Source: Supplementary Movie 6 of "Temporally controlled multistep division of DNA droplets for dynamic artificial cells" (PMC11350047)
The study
The authors build cell-free droplets from synthetic DNA and test whether chemical reactions can set the timing of changes in them. Three Y-shaped DNA nanostructures (A, B, C) do not stick to one another directly; one DNA linker joins A to C and another joins A to B. Single-stranded DNA triggers are designed to cleave each linker.

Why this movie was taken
It is one of several trigger conditions tested on the three-component droplets. The added mixture holds free triggers for the A-C linker, triggers for the A-B linker pre-bound to inhibitor RNA (miR-6875-5p and miR-4634, 1.25 RNA per trigger), and RNase H, which degrades RNA bound to DNA. Spinning-disk confocal fluorescence at 63 °C, one merged panel. Green is A (6-FAM), blue is B (Alexa 405); red is C, apparently Cy3 (inferred from the plots and dyes listed). Printed clock (read as h:min:s) 00:01:29 to 01:03:05, 59 frames, about 64 s apart if evenly spaced. Scale bar 20 µm.

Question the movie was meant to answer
After the mixture is added, does the arrangement of the three components change, and if so how and when for each colour?

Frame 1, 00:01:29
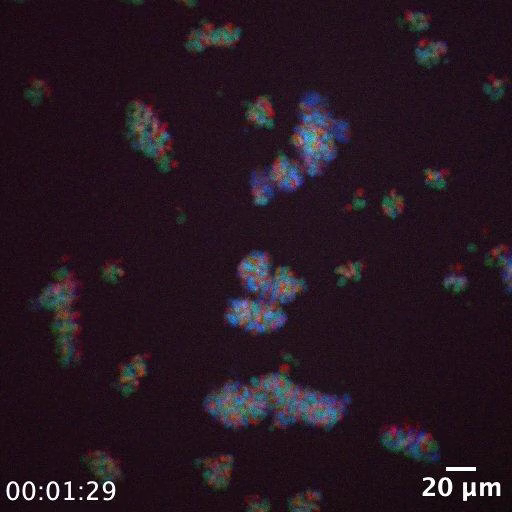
The system is a set of cell-free DNA condensates. Y-shaped nanostructures A (6-FAM), B (Alexa 405) and C (apparently Cy3) each bind their own kind, in designs like this usually through weak sticky ends that keep exchanging when warm, so the condensate can flow as a liquid. Only the linkers make unlike partners miscible: one joins A to C, another A to B, leaving A as the bridge between B and C. Cutting a linker should let that pair demix.

The experiment tests whether chemistry can order the two cuts. A-C triggers are free to act at once, whereas A-B triggers are masked by RNA. RNase H must digest that RNA first, and the excess RNA should prolong the delay. The design therefore predicts that C leaves first and B separates from A later.

By 00:01:29 the condensates are already patchwork clusters rather than uniform mixtures. C sits in micrometre-sized spots, some protruding from cluster edges, beside A-rich patches. A and B still overlap in many domains, though some regions are B-rich and many small clusters hold little B. Early A-C linker cleavage probably explains the C spots, but without a pre-trigger frame, incomplete initial mixing remains possible, and channel offsets could exaggerate the separation.

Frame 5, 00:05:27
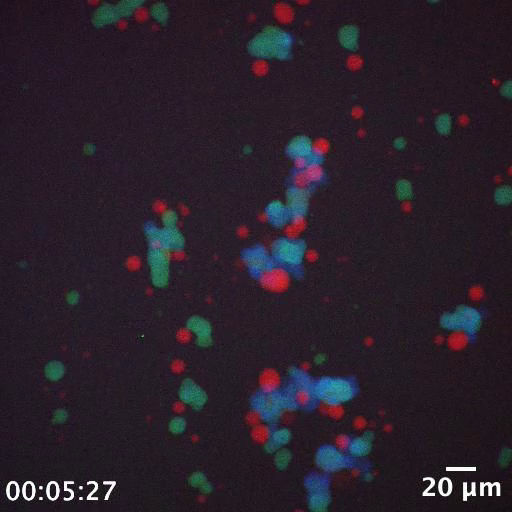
C is now demixing from the other two components, as expected if the unmasked triggers are cutting the A-C linker. Between 00:01:29 and 00:03:04 its small spots coarsen within the clusters. By 00:04:27 C has gathered into smooth, round droplets, many at cluster edges or already free, and the largest reaches nearly 20 µm by 00:05:27. This steady progression strengthens the earlier reading of the C spots as early demixing rather than poor mixing. C's rounding suggests a fluid phase in which fusion and surface tension minimise contact with A and B. C that still overlaps B-rich regions may simply lie above or below them.

A and B remain largely together, so most A-B linkers are probably intact, consistent with RNA still masking their triggers. Their shared bodies become smoother but stay lobed, perhaps because linked A-B material is more viscous. B-rich margins are clearer, but B-rich regions existed at the start, so they do not yet show A-B cleavage.

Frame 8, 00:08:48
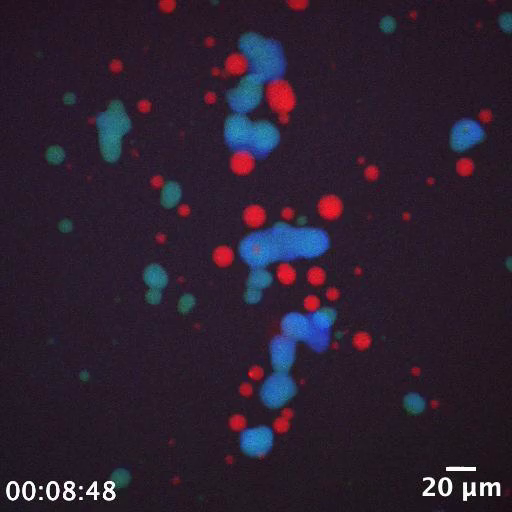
C has now almost completely demixed from A and B, while A and B remain together, as expected if most A-C linkers are cut and most A-B linkers are intact. C forms round droplets, mostly free or just touching the other bodies. The C that overlapped the B-rich cluster has cleared by 00:08:48, leaving only a few faint spots elsewhere. An oval C droplet about 25 µm long beside that cluster is probably relaxing after a recent fusion.

The A-B bodies lose their angular patches and become smoother, and the large central one is now a rounded rod. Surface tension is reshaping them, but more slowly than C. They may be more viscous or have a lower surface tension, although they are also larger, which alone slows rounding. A and B overlap more evenly, suggesting continued mixing through intact linkers and no sign yet that the RNA-masked triggers are acting. The abrupt shift toward B signal in nearly every A-containing body, even isolated ones, coincides with a longer gap between frames and a shift of the whole field, so it probably partly reflects refocusing and cannot be read as B uptake alone.

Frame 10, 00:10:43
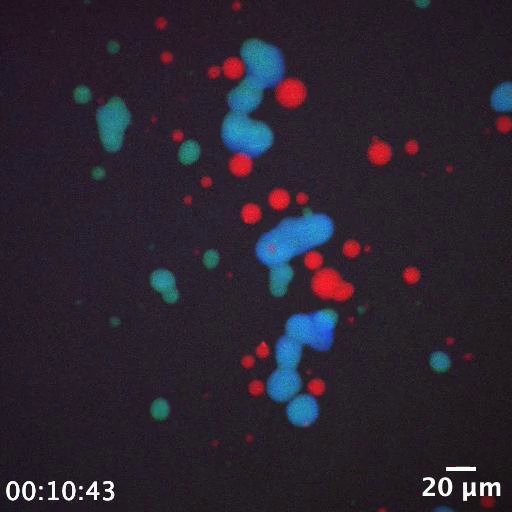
C and the A-B phase are now each coarsening separately, so C's removal looks essentially complete while A and B stay joined. The oval C droplet beside the upper cluster becomes round by 00:09:48, confirming the earlier relaxation reading. By 00:10:43 two small C droplets have probably joined a larger one, leaving a lobed body still rounding up. C droplets touch A-B bodies without spreading on them or remixing, as expected if few A-C linkers remain. The spot of C in the central rod persists, either trapped or lying above or below it.

The A-B bodies relax too, but more slowly: a notched pair becomes bean-shaped, the two lobes below the rod merge, and the lowest body becomes spherical. They thus remain fluid at 63 °C. A and B still overlap, and the persistent B-rich wedge has not spread, so RNA masking probably still holds. Small isolated bodies remain richer in A than the large ones, probably reflecting their initial composition rather than A-B cleavage.

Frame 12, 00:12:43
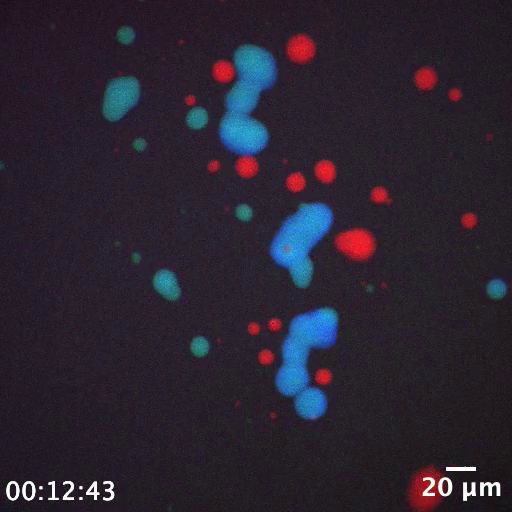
C droplets keep fusing with each other, while A and B remain in shared bodies, so there is still no sign that the A-B linker is being cut. The lobed C droplet, nearly 30 µm long, is a compact, nearly round oval by 00:11:43. By 00:12:43 it has apparently taken in the small C droplet beside the central rod and become a teardrop. Another small C droplet joins its neighbour above the rod.

A-B bodies also flow, but more slowly. The bean-shaped body fills in its notch to become an oval, and a two-lobed A-rich body of about 25 µm, similar in size to the C droplet, is only egg-shaped after two minutes. Rounding speed depends on viscosity divided by surface tension (PMC10044877), so the A-B phase may be more viscous, have a weaker surface tension, or both. Linkers that still cross-link it are a likely but untested cause.

The B-rich wedge of the lower cluster is being drawn into its neighbour, though its margin stays B-rich. The tail below the rod remains richer in A despite contact, suggesting slow internal mixing rather than new separation. The B-rich margins seen earlier have not clearly sharpened into separate B domains.

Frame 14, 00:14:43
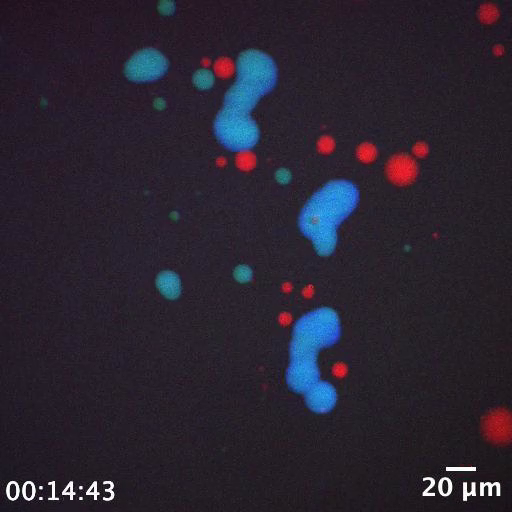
The A-B phase is now mixing internally rather than separating, which suggests that most A-B linkers still hold and the RNA mask remains effective. The A-rich tail of the central body gains B signal and joins it more broadly, while its small A-rich bump disappears into the body. In the lower cluster, the A-rich corner and B-rich wedge blend into a rounded lobe. Cleavage should instead sharpen these differences; the thin B-rich margins that remain do not show it.

Surface tension also thickens the waist of the upper cluster, but the A-B bodies remain elongated after two minutes. The C teardrop is round by 00:13:43, again consistent with a less viscous C phase. C touching A-B or A-rich bodies still does not remix.

The C spot in the central body moves with it as it drifts about 20 µm, making entrapment or attachment more likely than an unattached droplet above or below.

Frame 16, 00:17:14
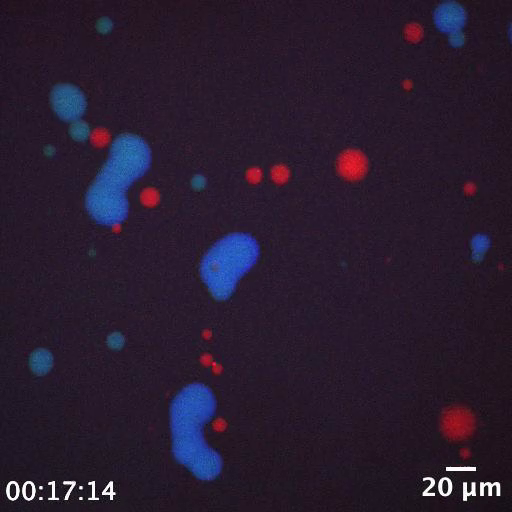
A and B still share the same bodies, so enough A-B linkers probably remain intact to hold them together while surface tension reshapes them. In the lower cluster, the end droplet's narrow neck widens until it forms one continuous bent body by 00:17:14. The central body draws in its tail, and the upper cluster shortens. C still relaxes faster: a small droplet joins the largest one, which is teardrop-shaped at 00:15:43 and round by 00:17:14.

The C droplet under the upper cluster now lies apart from it, consistent with weak adhesion once the A-C linkers are cut. The central body's C spot stays in it, but the large jump before the last frame is a shift of the whole field, so it adds little to the earlier case for entrapment or attachment.

A signal falls relative to B in nearly every body at that same jump as the background also shifts, so this is probably imaging-related rather than A leaving. A small body newly in view has a B-rich end and an A-richer end; with no earlier view, it could be early demixing or incomplete mixing after contact.

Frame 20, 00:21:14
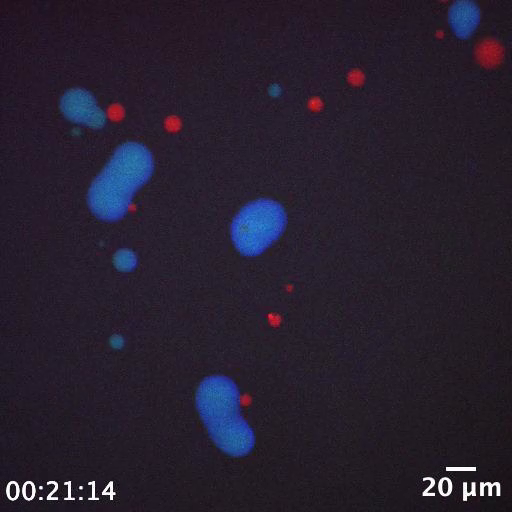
A and B stay in shared bodies past 21 minutes, and these bodies are still fusing with one another, so enough A-B linkers probably remain intact and the RNA mask still seems to hold. The central body draws in its tail to become a rounded oval, and the bent lower body partly straightens. An A-B body and its small A-richer neighbour become one teardrop, and a similar pair in the upper left begins to merge. If A and B no longer mixed, new A-B boundaries should appear instead.

C remains the faster fluid: two small touching droplets are one round droplet a minute later. A small C droplet shifts along the upper cluster's surface without being engulfed, suggesting weak adhesion only.

Droplets are also losing volume. An isolated C droplet narrows from about 12.3 to 10.8 µm in four minutes, and a small A-rich sphere from about 11.5 to 9.3 µm, although neither divides and both keep nearly the same brightness. DNA probably dissolves from both phases. Y-shaped motifs with 8–10-nucleotide sticky ends condense only near 61–64 °C (PMC10044877), so 63 °C may lie close to the dissolving point.

A signal stays at its reduced level relative to B. Thin B-rich rims, up to nearly 2 µm by 00:21:14, could be an early surface layer, but focus or motion between channel exposures could also produce them.

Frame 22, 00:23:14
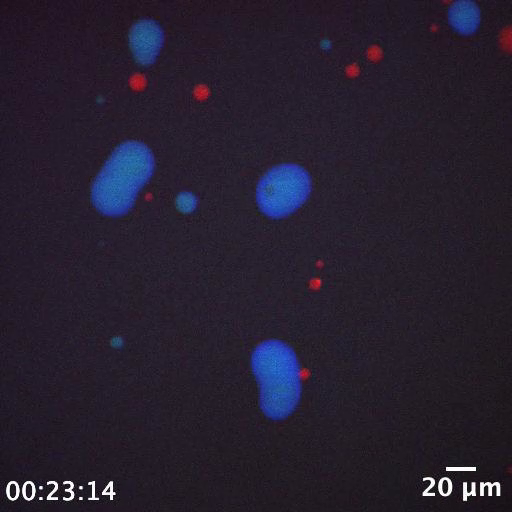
A-B bodies still fuse and relax as shared A-B fluids at 23 minutes, so most A-B linkers probably still hold and RNA masking has not yet clearly failed. The upper-left pair goes from a body with a distinct A-richer lobe to one teardrop of nearly even composition, the mixing expected while A and B are linked. Surface tension also rounds the upper-right teardrop and the central oval, while the longer upper and lower bodies shorten only slightly.

C stays immiscible with them: one droplet touches the merging pair's tip and then separates without joining, and the small one beside the upper cluster moves off its surface.

The central body's inclusion persists, now mostly as a B-poor spot with little C signal, so its earlier identification as trapped C is less certain. B-rich rims now follow much of the perimeter of the central and lower bodies, making sideways drift alone a weaker explanation. They may be early B enrichment at the surface, but channel focus differences could look the same.

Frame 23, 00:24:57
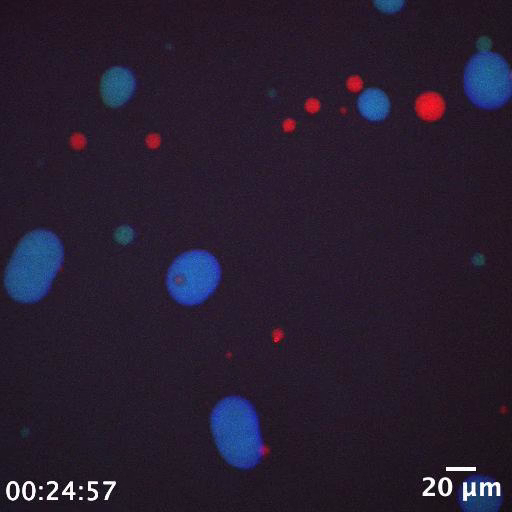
Large A-B bodies remain joined fluids at nearly 25 minutes, still losing their necks, so enough A-B linkers probably survive to keep them miscible. Surface tension smooths the long upper body's waist into an oval, and the lower bent body shortens from about 55 to 50 µm. The upper teardrop, apparently the same body after drift, becomes egg-shaped.

Small bodies and this egg-shaped one now look much richer in A relative to B, whereas large bodies keep strong B signal. This could be the first sign of B leaving after RNase H unmasks some triggers, with less B to lose in small bodies. Yet no separate B droplets appear, and bodies drifting by different distances suggest different depths, so focus could alter the A:B ratio.

C remains immiscible: a small droplet stays at the lower body's edge without spreading. The central inclusion again shows C signal, making trapped C more plausible than the previous note suggested.

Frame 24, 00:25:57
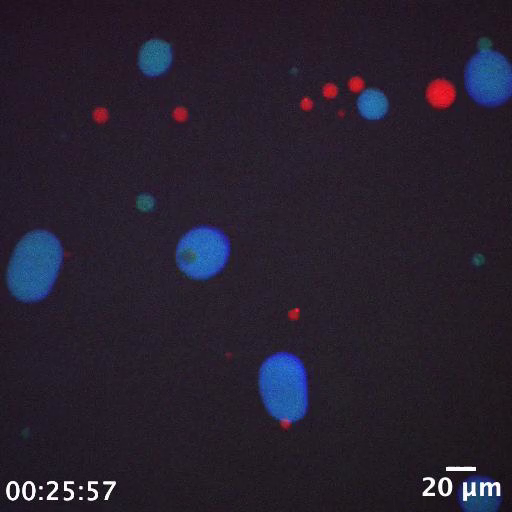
A and B still share fluid bodies at nearly 26 minutes, so enough A-B linkers probably remain uncut to keep them miscible. Surface tension has made the upper egg-shaped body almost circular and the central oval rounder. The longer bodies shorten only slightly, the lower one to about 48 µm.

The newly rounded body keeps almost the same A-to-B ratio as one minute ago, so B is not leaving it over this minute. Its step toward A came with the last jump of the field, when most bodies shifted the same way, so refocusing remains the likelier cause. The smallest bodies remain A-rich, as they were earlier, and no B droplets form. B-rich rims are thickest on the leading sides of some drifting bodies, which favours motion between channel exposures, although the nearly stationary upper-right body has a rim too.

C still adheres only weakly: one droplet shifts from the lower body's flank to its end without spreading, and another moves off the left body. The central inclusion now holds little C signal and is dim in A as well as B, and it has widened from about 5 µm at 00:21:14 to about 10 µm. That fits a growing DNA-poor pocket better than a C droplet, though a different section through it could also look wider.

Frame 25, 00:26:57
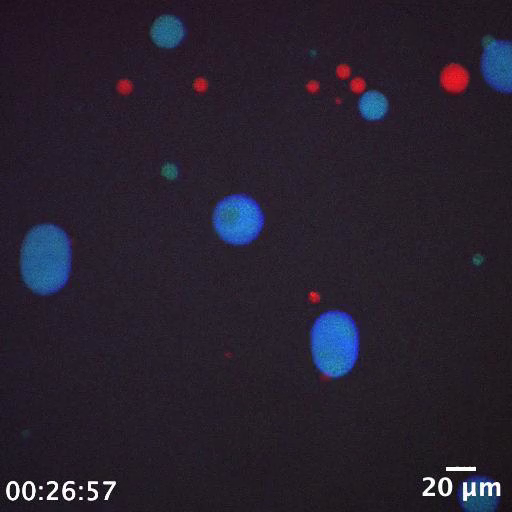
The A-B phase still shows no clear demixing, so most A-B linkers probably hold, and A and B share every large body. The lower body, fairly uniform a minute ago, now has a faint A-richer patch at one end, but its fine A and B texture still match. In the central body, the inclusion looks broader and more diffuse, about 11 µm wide, and has lost its C signal. It is poor in B and not enriched in A, so it is not an A domain. A DNA-poor pocket seen slightly out of its mid-plane would fit. In DNA nanostar droplets attacked by a DNA-cutting enzyme, such vacuoles appear and grow (PMC10275875), but whether that happens here is a guess.

B-rich rims now run almost all the way round both bodies, rather than being thickest on one side. This weakens the drift explanation from the last note and fits B enrichment at the surface, though focus differences between channels remain possible.

Both bodies still flow: the central one is nearly circular and the lower one shortens to about 45 µm. C droplets remain separate from them.

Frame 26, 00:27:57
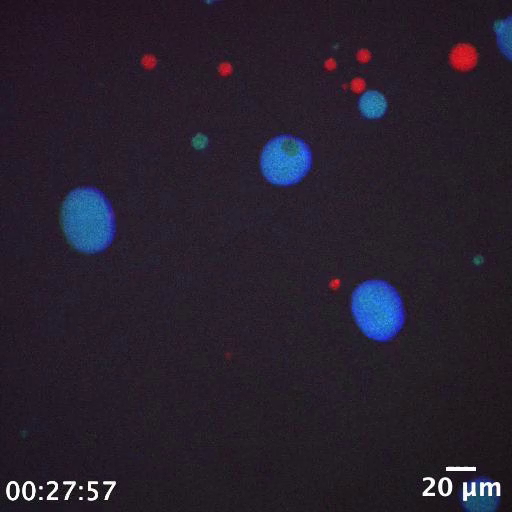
A and B remain joined in every large body, so most A-B linkers probably still hold, and the case for early cleavage stays weak. The A-richer patch at the lower body's end is no longer distinct, with A signal now spread through its interior, so it was not a stable domain. The central body's inclusion has a clearer edge, sits nearer the body's surface and is dim in both A and B, with no C signal. It is therefore more like a DNA-poor pocket carried round by internal movement than a separate A-rich phase, and it has not grown in this minute.

The left body, drifting quickly, now has a B-rich edge on its leading side and an A-rich edge behind, as motion between channel exposures would produce. The nearly stationary body beside the C droplets has little rim, again favouring drift, though the fuller rim on the lower body leaves surface enrichment possible.

The lower body shortens from about 45 to 41 µm and the left body shortens slightly, but they barely widen. Surface tension alone would widen them, so they are also losing volume. C stays immiscible, with one droplet touching the stationary A-B body without spreading.

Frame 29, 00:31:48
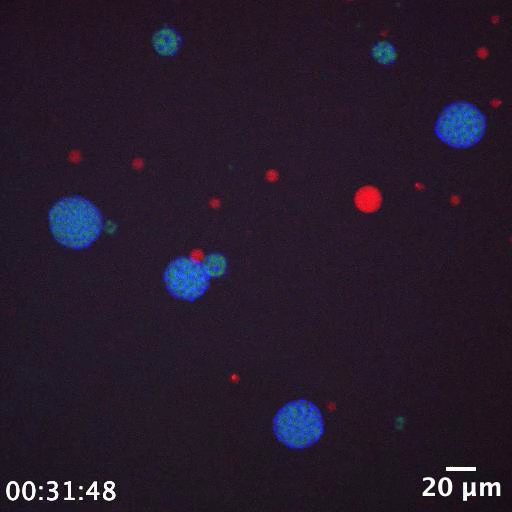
A and B are now demixing inside their shared bodies, about 20 minutes after C had largely separated, as expected if RNase H has removed enough RNA to free the A-B triggers. The bodies are only faintly grainy at 00:28:57, finely mottled by 00:29:57, and by 00:31:48 contain A-rich patches a few micrometres wide within B-rich material. The C droplets stay even, so this is not just image noise.

The pattern arises throughout bodies of different sizes at nearly the same time, resembling spinodal decomposition: linker loss probably crosses a miscibility threshold everywhere, rather than cleavage advancing inward from the surface. Small A-rich bodies show the inverse pattern, with B-rich spots inside A, consistent with their composition.

B-rich rims now surround most large bodies, making surface enrichment of B more likely than earlier drift arguments allowed. The central body's inclusion is lost in the mottling. Its small A-richer neighbour touches it without merging, and C still does not remix.

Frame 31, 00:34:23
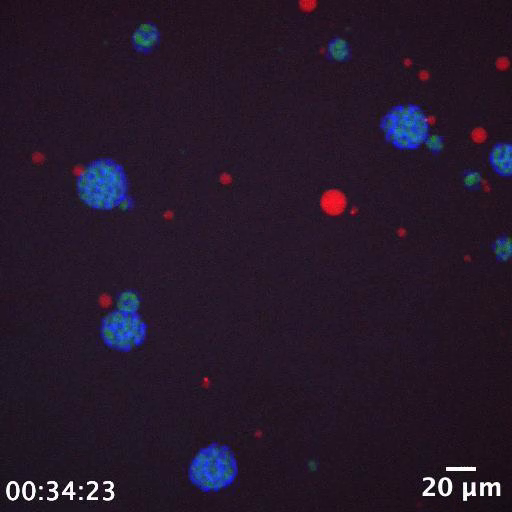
The A-B bodies have moved from the onset of demixing to coarsening: the fine mottling of 00:31:48 becomes distinct A-rich patches, roughly 4 µm wide, in a B-rich network by 00:34:23. Continued A-B linker cleavage probably makes the two phases more different, while fusion or molecular exchange between like domains enlarges them at the expense of interface. Much A and B signal still overlaps, so separation is partial, although domains stacked in depth would also blur it.

B-rich domains now bulge from the surface, turning smooth rims into scalloped outlines, clearest on the upper-right body. This strengthens the case that the rims are real B enrichment rather than channel drift. Small bodies show it more simply, with A-rich interiors and B at the edge or in one cap.

The left body joins its small A-richer neighbour at 00:32:48, yet the neighbour persists as a bump with separate A and B parts instead of blending in. C droplets remain excluded, and one leaves the lower pair.

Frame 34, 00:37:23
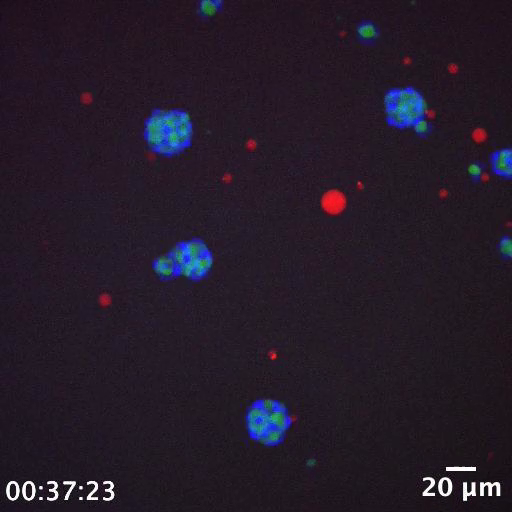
The A-B bodies keep coarsening as A and B sort into fewer, larger and purer domains. In the bottom body, the A patches grow from about 4 µm to roughly 8 µm by 00:37:23, and A and B signals overlap less, although much of the upper-left body is still mixed or stacked in depth. Continuing A-B linker cleavage probably purifies the phases, while surface tension drives like domains to fuse.

Small bodies are further along, probably because they hold few domains separated by short distances: the two at the top go from several patches to one main A domain with B caps or edges. B still tends to coat A, and the two stay attached where C detached, perhaps because surviving linkers hold their interface.

In the lower-left pair, B-rich material now bridges a broader neck while the A domains stay apart, so B joins B without remixing with A. The upper-left body's bump is no longer visible, either absorbed or rotated out of view. C stays excluded.

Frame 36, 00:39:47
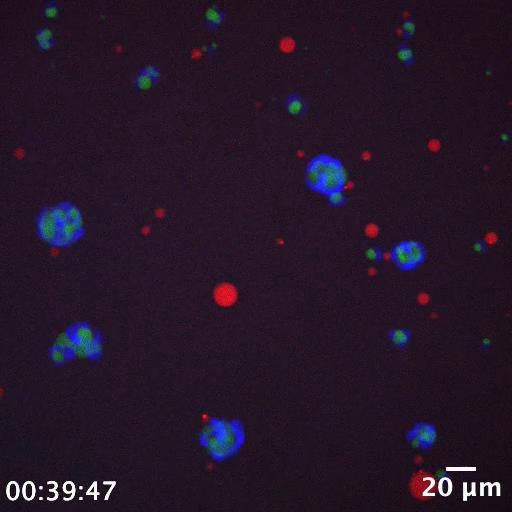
The A-B bodies are still coarsening: A collects into fewer, larger domains while B stays continuous around them. In the upper-left body, many A patches give way to a few, the largest about 10 µm across. The body with the attached small neighbour changes from fine mottling to several broad A patches inside a thicker B rim. Like domains probably fuse as ongoing A-B linker cleavage raises the cost of the A-B interface.

In the lower-left pair, A-rich material now also occupies the neck, beside B, and the larger lobe has a rounded A domain about 10 µm wide. A may be joining A across the neck, though rotation could also bring hidden domains into view. The bottom body's B forms bulky surface lobes with a notch between them, but A and B still overlap in its centre, perhaps from stacked domains.

Small bodies, including newly drifted-in ones, mostly hold one or two A domains with B shells or caps, and A and B have not detached. A small C droplet reaches the bottom body without spreading or remixing.

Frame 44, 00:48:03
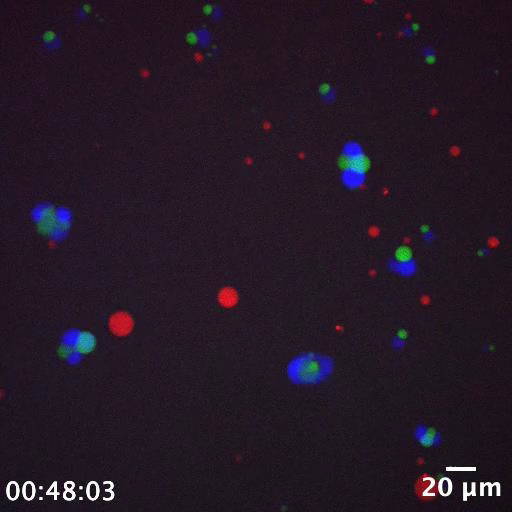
A and B have gone from a B coat around A to separate droplets that only touch, the second separation in the programmed order. Small bodies change first: by about 00:42:47 many are simple pairs, one round A droplet beside one B droplet. The body near the small C droplets follows, its A domain emerging from the B rim as a sphere about 11 µm wide. The upper-right body sorts into B lobes with A between them, while the larger left body still has A surrounded by several B lobes. Larger bodies probably lag because more domains must meet and fuse.

The loss of the coat suggests that continued linker cleavage raises A-B interfacial tension until engulfing A no longer pays, so the B shells described earlier were probably transient. Pairs stay in contact, perhaps through surviving linkers or weak attraction. Remaining A-B overlap has sharp, round edges, so it is more likely stacked droplets than mixing.

A C droplet about 17 µm wide touches the lower-left body and moves away by 00:48:03, so C still adheres little.

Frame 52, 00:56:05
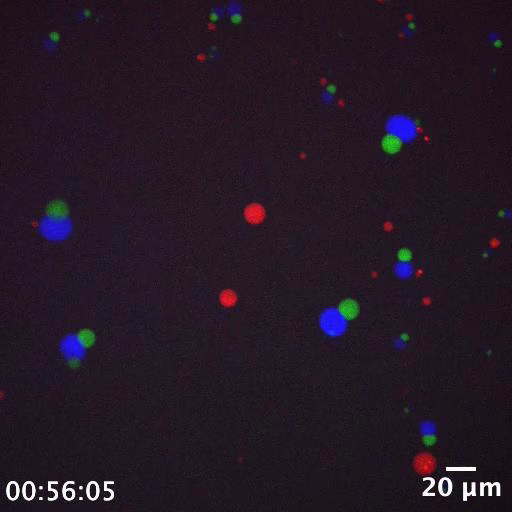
The large bodies now finish the second separation: their scattered domains resolve into one A droplet touching one B droplet, as the small bodies did earlier. In the upper-right body, the two B lobes that flanked A become one oval by 00:51:03, and A sits beside it as a sphere about 13 µm wide by 00:53:03. The left body's B lobes likewise merge around one A domain. Each fusion removes interface, and with most A-B linkers presumably cut, only like material joins.

Much A-B overlap disappears as the partners come to lie side by side with sharp boundaries, strengthening the stacked-droplet reading. In the central body, A nearly vanishes at 00:51:03–00:52:03, then appears as a round droplet by 00:53:03, so the pair probably rolled A into focus rather than expelling it suddenly.

The lower-left body lags: its B lobes have fused, but B still keeps two A droplets apart. A-B pairs remain in contact, perhaps through residual linkers or weak attraction, while C stays largely free.

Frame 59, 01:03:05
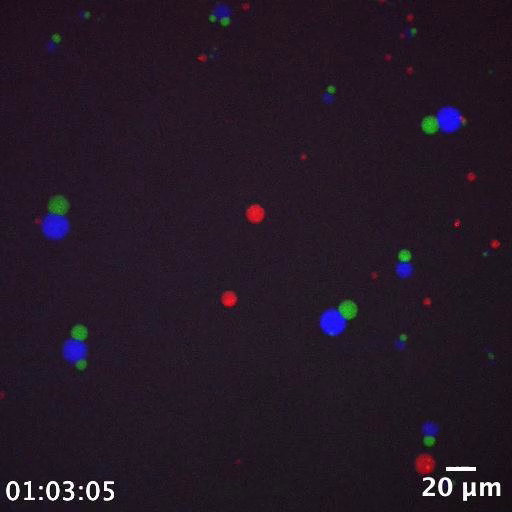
The second separation is essentially complete: A, B and C now occupy separate droplets, and the remaining changes are relaxation, like-with-like fusion and steady loss of volume. In the upper-right pair, the oval B droplet becomes round while A shifts around it. The left pair's A and B move from overlapping to nearly side by side. Their contacts look narrower, perhaps because further linker loss weakens adhesion, though rotation into the focal plane would also reduce overlap.

The right-centre pair keeps its arrangement but is not at equilibrium. Its B droplet shrinks from about 18 to 17 µm and its A droplet from about 13 to 12 µm, while a lone C droplet shrinks from about 13 to 11.5 µm. All three keep about the same brightness, so DNA probably leaves the droplets rather than packing more tightly.

At the top, two neighbouring pairs join through B, leaving one larger B droplet with two unfused A droplets. The lower-left body likewise straightens into A-B-A, so B can hold A droplets apart even after demixing.

A-B pairs stay attached while several small C droplets drift off, suggesting residual A-B adhesion, although one C speck stays on the upper-right pair's B droplet. Overall, C separates by about 9 minutes and A-B demixing starts near 28–30, matching the designed RNA delay, though attributing it to RNase H requires controls outside this movie.

